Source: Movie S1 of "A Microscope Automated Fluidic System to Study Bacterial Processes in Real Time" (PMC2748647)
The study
The authors build a flow chamber in which bacteria lie between a coverslip and a 0.5 mm agar pad. Injected solutions reach the cells by diffusion through the pad, so the medium can be changed during filming.

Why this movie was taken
It is part of a test on live E. coli fed with LB and exposed for a limited time to methyl viologen (10 µM), which generates superoxide inside cells; the times of injection and removal are not given for this movie. The cells carry IbpA-YFP, a marker of protein aggregates, and SodA-mCherry, a fusion to a superoxide dismutase. Left: phase contrast with YFP (green). Right: mCherry (red) with software-drawn cell contours and the identified YFP foci (magenta). Contours are green for cells without an identified focus; the caption says yellow for cells with one, but they look cyan in the frames. Stated interval 5 min; clock printed in the frames; scale bar 1 µm.

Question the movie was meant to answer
How do the cells, the YFP foci and the mCherry signal behave over time, and does the mCherry signal differ between cells with and without a focus?

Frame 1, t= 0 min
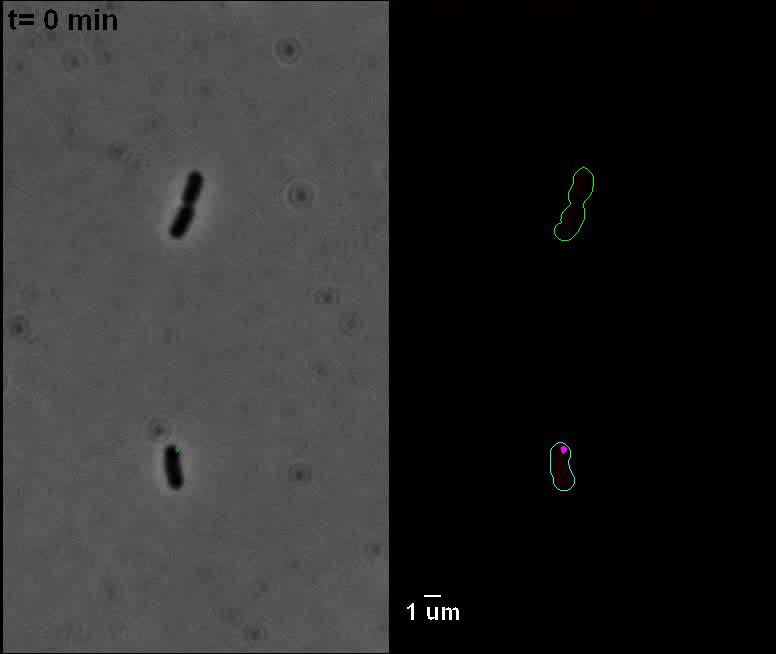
These E. coli cells are rods that elongate on LB and split at mid-cell, and they carry reporters for two kinds of stress. IbpA is a small heat-shock chaperone that binds misfolded proteins, so an IbpA-YFP focus marks an aggregate. SodA is the manganese superoxide dismutase. In other work, methyl viologen takes electrons from cellular reductases and passes them to oxygen, making superoxide, and the redox-sensing SoxR–SoxS pathway then switches on sodA (PMC2064960). SodA-mCherry should therefore report this defence, with a delay for synthesis and fluorophore maturation. The experiment asks whether a cell already carrying an aggregate responds differently from one without.

At the start, the cells look like growing, weakly induced bacteria. The upper one, about 4 µm long, is deeply constricted at mid-cell and close to separating, though the software still outlines it as one cell without a focus. The lower one, about 2.6 µm, has no constriction and is probably earlier in its cycle. It holds one faint IbpA-YFP focus near a pole, where aggregates commonly settle because they diffuse in the space the nucleoid leaves free (PMC3636022); which pole is older cannot be told. SodA-mCherry is close to background in both, yet along the whole body of the focus-bearing cell it is about twice as high. With one cell of each kind and so little signal, this may be chance variation in basal expression.

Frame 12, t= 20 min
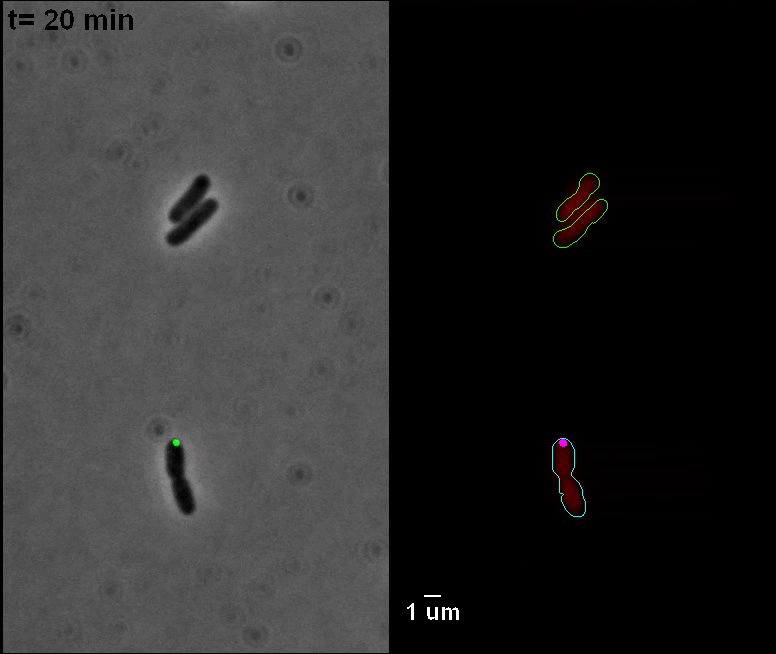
All the cells have begun to accumulate SodA-mCherry while growing at full speed, so any superoxide stress is not yet costing them growth. The signal starts to rise at 15 min and is two to three times higher again at 20 min in all three cells. This fits sodA induction by methyl viologen. In other work the SoxS-controlled genes respond within 10 min of paraquat, the same compound (PMC2064960), while mCherry can mature over an hour or so (PMC3796512), so the visible rise should lag the switch; without the injection time the trigger is inferred. The focus-bearing cell has lost its early lead: at 20 min one focus-free daughter is the brightest, while the other is about as bright as the focus-bearing cell.

The focus-free cell separated by 5 min, and its daughters have slid side by side as they elongate, probably because the agar confines them. Together they went from about 4 to 7 µm, while the focus-bearing cell went from 2.6 to 4.5 µm and is now constricting at mid-cell. Both imply doubling in roughly 25 min, so the aggregate is no visible burden. Its IbpA-YFP focus stays in the polar cap but is dim, brighter and dim again at 0, 5 and 10 min, shifting across the cell's width at 10 min, and is then bright and close to the pole from 15 min. Such flicker fits a small aggregate diffusing in and out of focus better than steady chaperone recruitment. Only one future daughter should inherit it.

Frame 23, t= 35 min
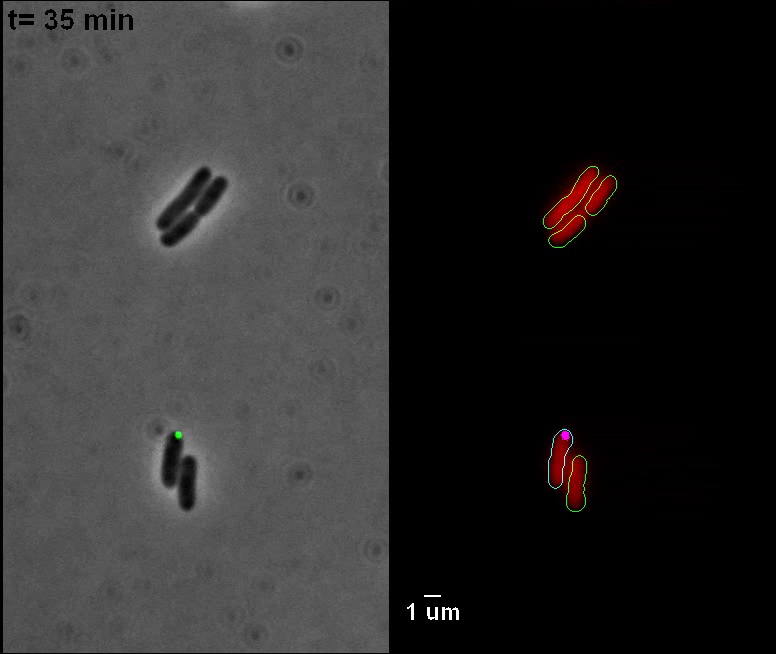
All the cells are still building up SodA-mCherry, fast enough to outrun the dilution caused by growth: the signal rises at each time point through 35 min. Sustained sodA induction fits this, though maturation of fusion made earlier may contribute. Combined length goes from about 7 to 10 µm in the focus-free family and 4.5 to 6.9 µm in the other, so doubling remains near 25 min and no growth cost shows.

The focus-bearing cell has divided by 30 min, and its daughters slide side by side. One keeps the whole visible IbpA-YFP focus at the pole away from the new septum, now its old pole; the other has none. These sisters match in SodA-mCherry to within about 10%. The focus-free family averages about 20% brighter, but it is not uniform: its undivided cell is the brightest of all, some 25–30% above its own sister at 25–30 min, while that sister's daughters span the carrier's level at 35 min. The largest difference between sisters is therefore between two cells without a focus, so ordinary cell-to-cell variation outweighs any effect of this aggregate. Light from packed neighbours may add to it. One focus-free cell divides by 35 min while its brighter sister keeps elongating undivided.

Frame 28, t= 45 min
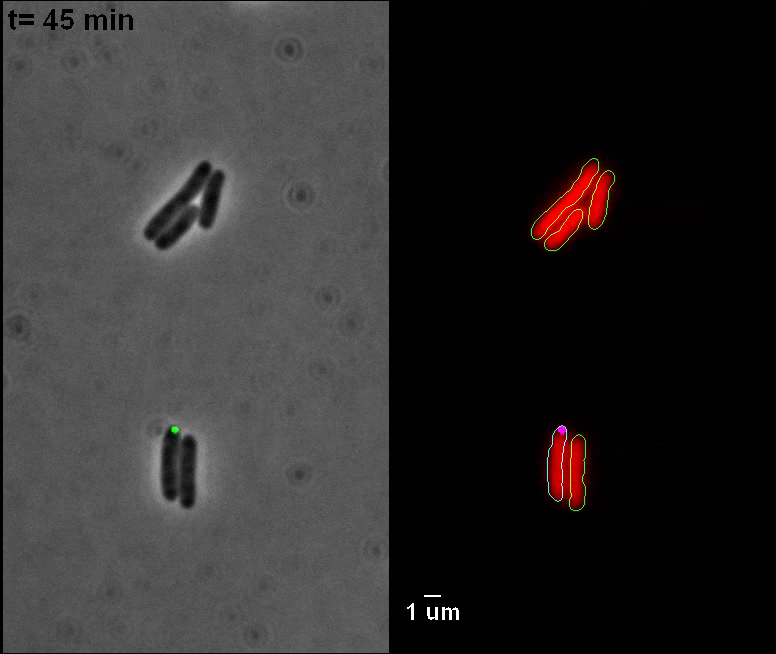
The cells are still adding SodA-mCherry faster than growth dilutes it: the signal rises at 40 min and again, more steeply, at 45 min in all five. Continued sodA transcription is the likely cause, with late-maturing mCherry contributing. The focus-bearing cell and its focus-free sister brighten together, still within about 10% of each other, and by 45 min both lie below all three cells of the other family, which average about 20% more. Within that family the undivided cell is still the brightest at 40 min; by 45 min the three look alike, partly because the brightest pixels are reaching the top of the display. The SodA level thus differs more between families and between focus-free cells than it does with the aggregate.

The carrier and its sister also grow alike, each from about 3.4 to 4.4 µm, sliding into register as they elongate. The single IbpA-YFP focus stays at the old pole and no new one is detected, so the presumed superoxide stress is not producing visible new aggregates.

In the focus-free family, the two newest cells pivot apart at their former septum. The undivided cell reaches about 6 µm, only now near the combined length of its sister's daughters at 35 min, so it probably lags in its cycle rather than being blocked in division. No cell divides here.

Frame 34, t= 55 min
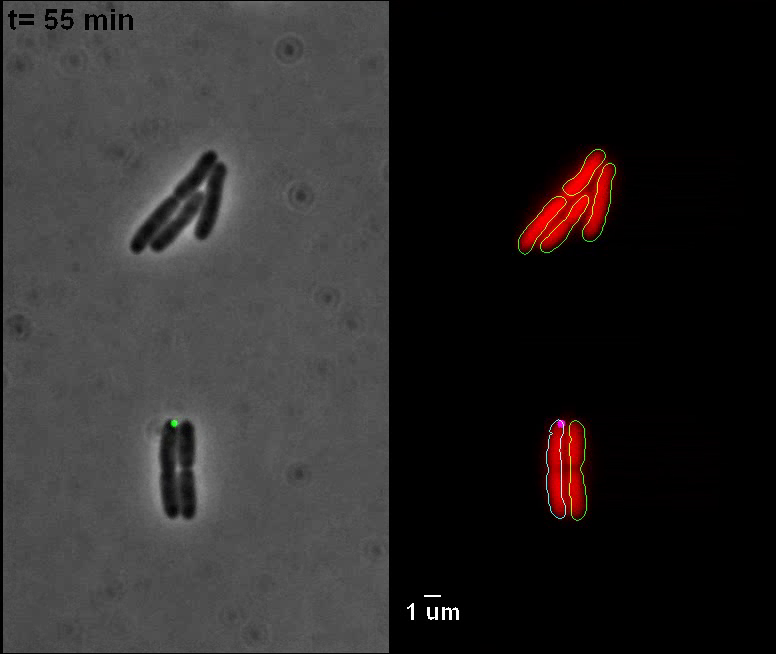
The cells are still coupling growth to division normally, but SodA-mCherry has stopped rising: it is flat from 45 to 50 min and level or slightly lower at 55 min in both families. Each family's total still grows by about 30% in these 10 min, in step with its cells, so synthesis and maturation now just balance dilution. Because slow mCherry maturation keeps adding signal after synthesis slows, sodA expression may already be declining.

In the focus-free family, the long cell finally divides between 50 and 55 min, about 20 min after its sister, supporting late timing rather than a division block; the family now has four cells, and the long cell's daughters keep its higher SodA-mCherry.

The focus-bearing cell and its sister have both grown from about 4.4 to 5.8 µm, still doubling in roughly 25 min, and both now pinch at mid-cell. The sister's furrow is deeper, but a few minutes' difference is ordinary variation and cannot be assigned to the aggregate. Its IbpA-YFP focus remains at the old pole, clear of the division site, so again only one daughter should inherit it. The two sisters remain similar and, though close to the dimmest cells of the other family, below its average; near-saturated display in that family limits comparison. No new focus is detected.

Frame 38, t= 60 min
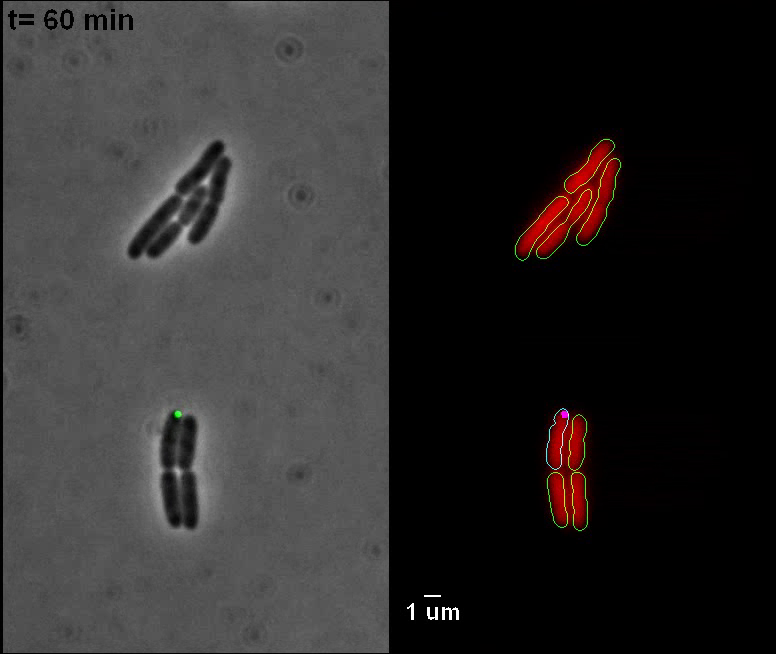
The cells keep growing and dividing on schedule, but their SodA-mCherry signal now falls clearly for the first time, in every cell at once, by about a fifth. Five minutes of growth without new synthesis would dilute it by only about 13%. Switched-off sodA plus dilution, for instance if methyl viologen has been removed, is therefore probably not the whole cause. Bleaching or a change in focus or exposure may add to it.

The focus-bearing cell and its sister have both divided since 55 min, about 25–30 min after their own birth, so the earlier difference in furrow depth meant no real delay. One of the four daughters, each about 3.3–3.6 µm, keeps the single IbpA-YFP focus, still at the same old pole. Its SodA-mCherry matches that of its three focus-free relatives.

In the other family, the two cells born by 35 min now show deep mid-cell constrictions, though the software still outlines each as one. The two younger cells only elongate, preserving the lag between the branches.

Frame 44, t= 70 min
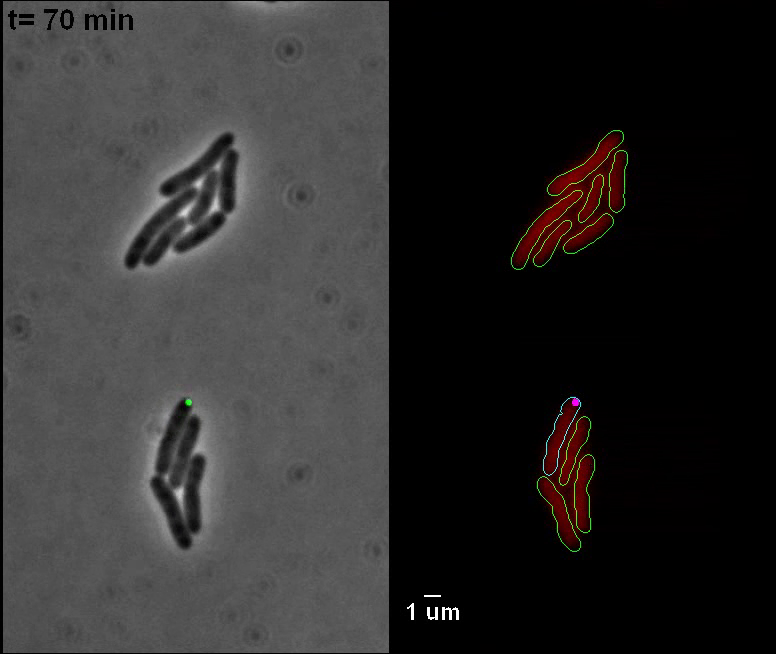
The cells have probably turned off new SodA synthesis: SodA-mCherry falls at 65 min and again at 70 min in every cell, so an isolated lapse in focus or exposure no longer explains the drop. That would fit methyl viologen being removed and SoxR returning to its inactive state, though the injection time is unknown. Ten minutes of growth should dilute a stable protein by only about 25%, yet the signal falls by nearly half. The total in each family, which dilution cannot change, drops by about a third, so bleaching, breakdown of the fusion or an imaging or display change must add to it.

Growth is undisturbed. The focus-bearing cell goes from about 3.5 to 4.8 µm and its three focus-free relatives elongate similarly, sliding and splaying as they do. Its IbpA-YFP focus stays at the old pole, and its SodA-mCherry fades with theirs. In the other family, whose average lead has shrunk below 10%, the two constricted cells are separate by 65 min, making six; the two younger cells remain undivided. These two, daughters of the brightest early cell, are still clearly brighter than the outer pair of their cousins, so a difference set up in two focus-free sisters has outlasted division.

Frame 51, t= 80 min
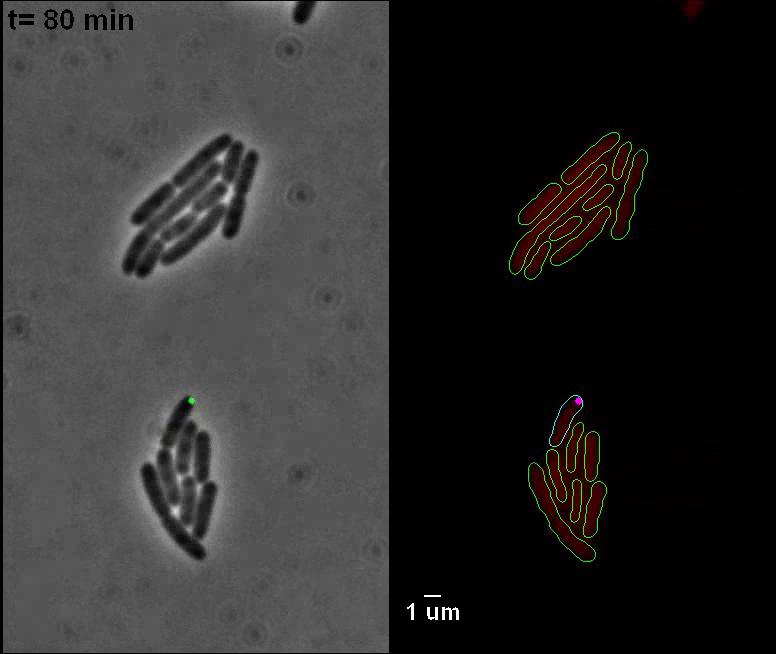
The cells keep dividing while SodA-mCherry fades further. At 75 min it drops by about another quarter, still faster than dilution, but at 80 min by only 10–15%, about what growth alone would do once sodA is off, and each family's total hardly changes. The extra loss therefore eases here, which fits poorly with bleaching or breakdown at a fixed rate. The average difference between the families has almost disappeared. The carrier is among the dimmest cells at 80 min, but it sits exposed at the tip of its family, where a focus-free edge cell is nearly as dim. Cells enclosed by others look brighter, probably from neighbours' light.

In its family, a more distant relative divides by 75 min, and the focus-bearing cell and one other follow by 80 min, giving seven cells. The focus-bearing cell makes two daughters of similar length, about 3.3 µm, and only one inherits the IbpA-YFP focus, still at the old pole. The probable sister of the cell that has just divided, without a focus, is about 6.6 µm long and still outlined as one cell. The aggregate carrier thus divided ahead of its sister, further evidence against a division cost.

The other family goes from six to nine outlined cells, and the phase image shows pinches in others not yet split by the software. As they lengthen, these cells slide into parallel, closely packed rows. No new focus is detected.

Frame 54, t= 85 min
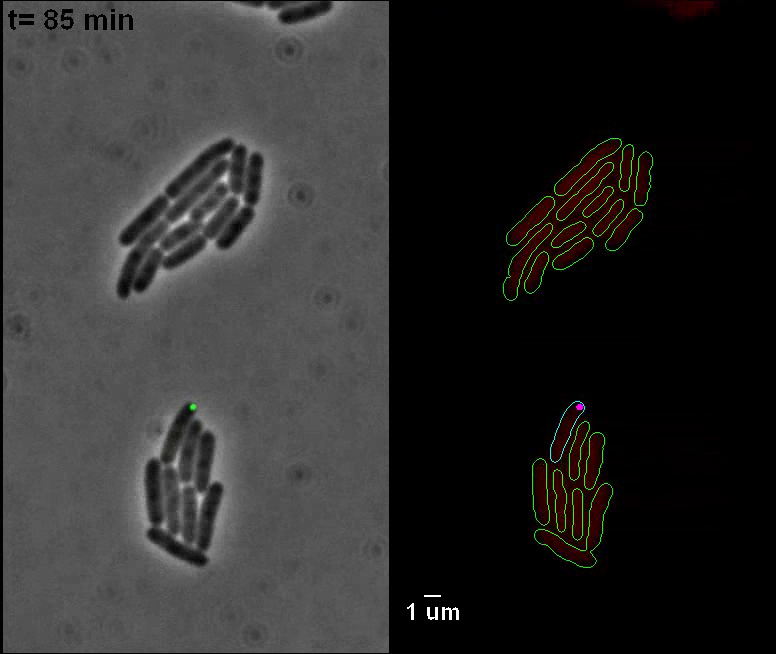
The cells are still dividing on time as the stress response fades. In the focus-bearing family, the 6.6 µm focus-free cell has split into daughters of about 4 µm each, giving eight cells, the product of three rounds of division from the founder. It divided no more than about 10 min after the aggregate carrier, so its extra length at 80 min reflected a late division, not a block. The daughters have jackknifed at their septum, one swinging alongside its relatives, probably because elongation compresses a chain held between agar and coverslip.

The aggregate carrier grew from about 3.3 to 3.9 µm, at least matching its relatives, with its single IbpA-YFP focus still at the old pole.

The other family goes from nine to twelve outlined cells; one outline still spans a pinched pair, and another new pair buckles at its septum.

SodA-mCherry falls by about a fifth in both families, somewhat more than five minutes' dilution predicts, but the signal is weak. Edge cells read lower than enclosed ones, and the carrier's level is ordinary for its exposed position.

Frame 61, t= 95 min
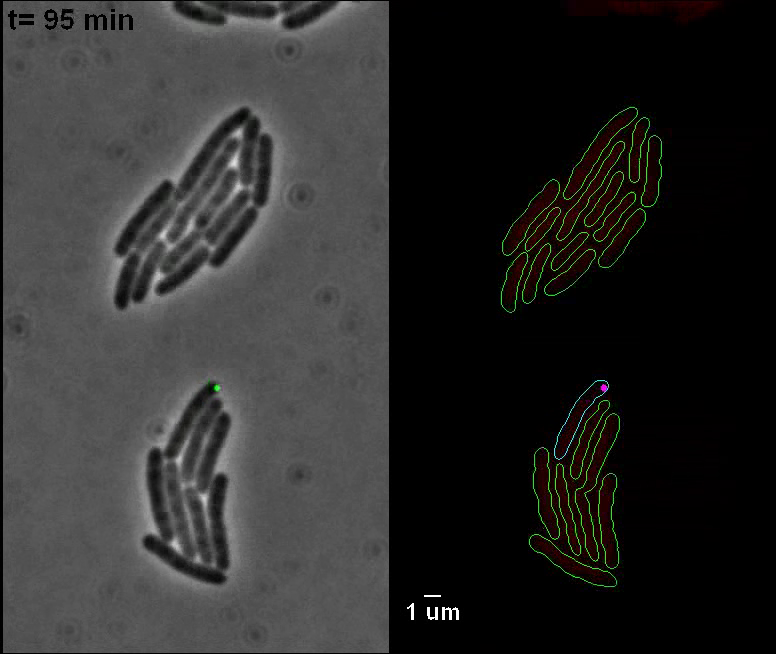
The cells are elongating between divisions, and their packing is now under mechanical strain. The focus-bearing family stays at eight. The aggregate carrier lengthens from about 3.9 to 5.4 µm and its relatives grow in proportion, so the aggregate still costs no visible growth. Its IbpA-YFP focus stays at the old pole, with no convincing second focus.

Several of these rods now bow, and the one lying across the ends of the rows is pushed outward. Probably each rod presses on its neighbours as it lengthens while agar and coverslip hold them in a single layer.

The other family goes from twelve to thirteen outlined cells, mainly because the pinched pair is now resolved as two. Its rows shear past each other, most abruptly between 90 and 95 min, and the sliding cells pack side by side. Its two longest rods, about 6.5–7 µm, remain undivided. One interior rod end turns darker in phase contrast, possibly beginning to ride over its neighbour.

SodA-mCherry falls by about a third in these 10 min, in carrier and focus-free cells alike. Growth dilution without renewed sodA induction would account for most of this.

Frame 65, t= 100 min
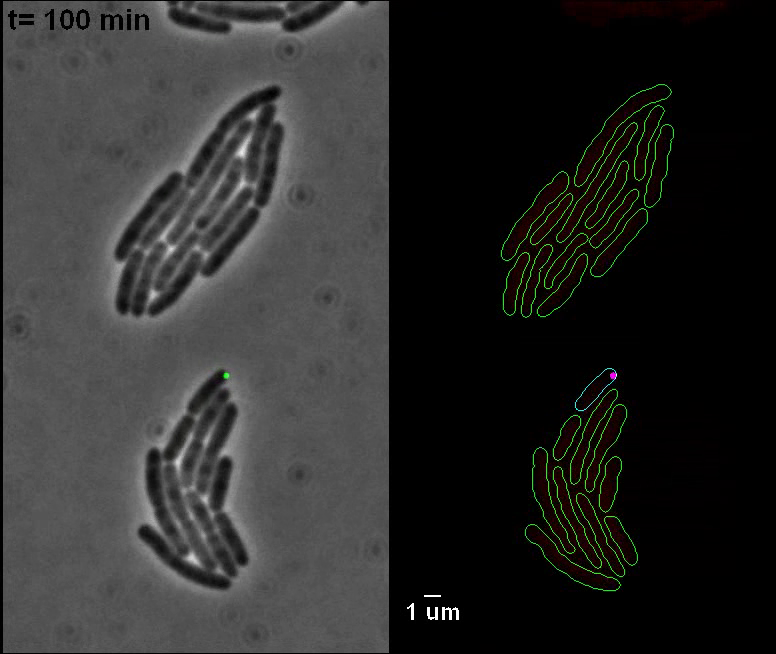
The cells keep cycling normally as the SodA response fades toward background. The aggregate carrier has divided again, its fourth division in the movie and only about 20 min after the last, among the first of its generation. Its daughters are about 3.2 and 3.0 µm long, and only the outer one holds the IbpA-YFP focus, still at the old pole. The aggregate thus appears to stay put while growth and septation add new cell material elsewhere, leaving every sister free of it. The carrier's elongation rate is unchanged, so it divides early because it divides at a shorter length, about 5.4 µm before this split, while several relatives reach 5.5–6.6 µm still undivided. A relative also divides, its daughters jackknifing at the septum, making ten outlined cells.

The other family stays at thirteen. Its two longest rods grow from about 7 to over 8 µm without a resolved split, so they continue to elongate, and the outer one bows as its free end extends beyond the packed rows. They are probably late dividers; a block cannot yet be excluded.

SodA-mCherry drops by roughly another third. The carrier, at the exposed tip, is the dimmest of its family but within the range of the other family's cells, so this says little about the aggregate.

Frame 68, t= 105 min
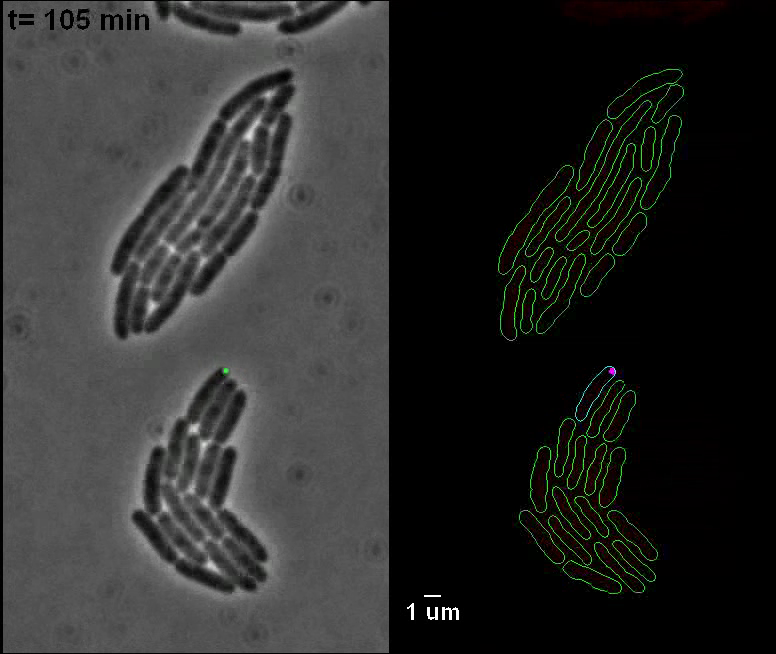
The cells in the aggregate family have completed a fourth round of division almost together, and dividing has eased the mechanical strain. Six focus-free cells split in these 5 min, taking the family from ten outlined cells to sixteen, the number expected after four rounds from one founder in 105 min, or about 26 min per generation. The aggregate carrier was among the first in this round and has now grown from about 3.2 to 3.7 µm, so it shows no lag. Its IbpA-YFP focus remains at the old pole.

Several bowed rods divided into straighter daughters that pivot at the new septa, folding the arc into a sharper chevron; the septum probably acts as a hinge that releases bending stress.

In the other family, the bowed outer rod has split, so it was late, not blocked. Its inner counterpart still has no clearly resolved split. This family now has roughly eighteen outlines, but one seems too short to be a whole cell.

SodA-mCherry is near background everywhere, with no visible carrier difference.

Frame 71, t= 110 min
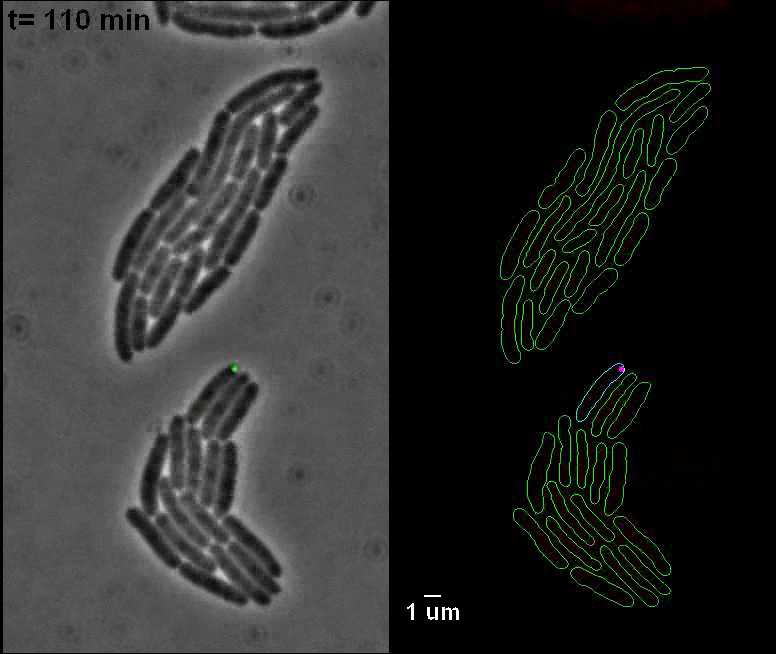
The cells are out of phase between families: the aggregate family is elongating between rounds while the other is dividing. The former stays at sixteen. Its carrier grows from about 3.7 to 4.2 µm, still doubling in roughly 25 min, and its focus-free relatives lengthen comparably. The IbpA-YFP focus remains at the old pole, with no new one.

In the other family, the long rod along the outer flank splits into two daughters of about 4.5 µm. A rod on the opposite flank divides too and kinks at its septum, and interior cells also separate, bringing the count to about twenty-three outlines. The inner long rod now spans roughly 12 µm as outlined and still has no clearly resolved split; at that length the outline probably covers more than one cell, with the septum hidden by crowding, though a late division cannot be excluded. The suspiciously short outline noted at 105 min now spans about 2 µm over a distinct rod, so it is probably a real, incompletely outlined cell.

SodA-mCherry remains near background, with no visible carrier difference, giving no sign of renewed induction.

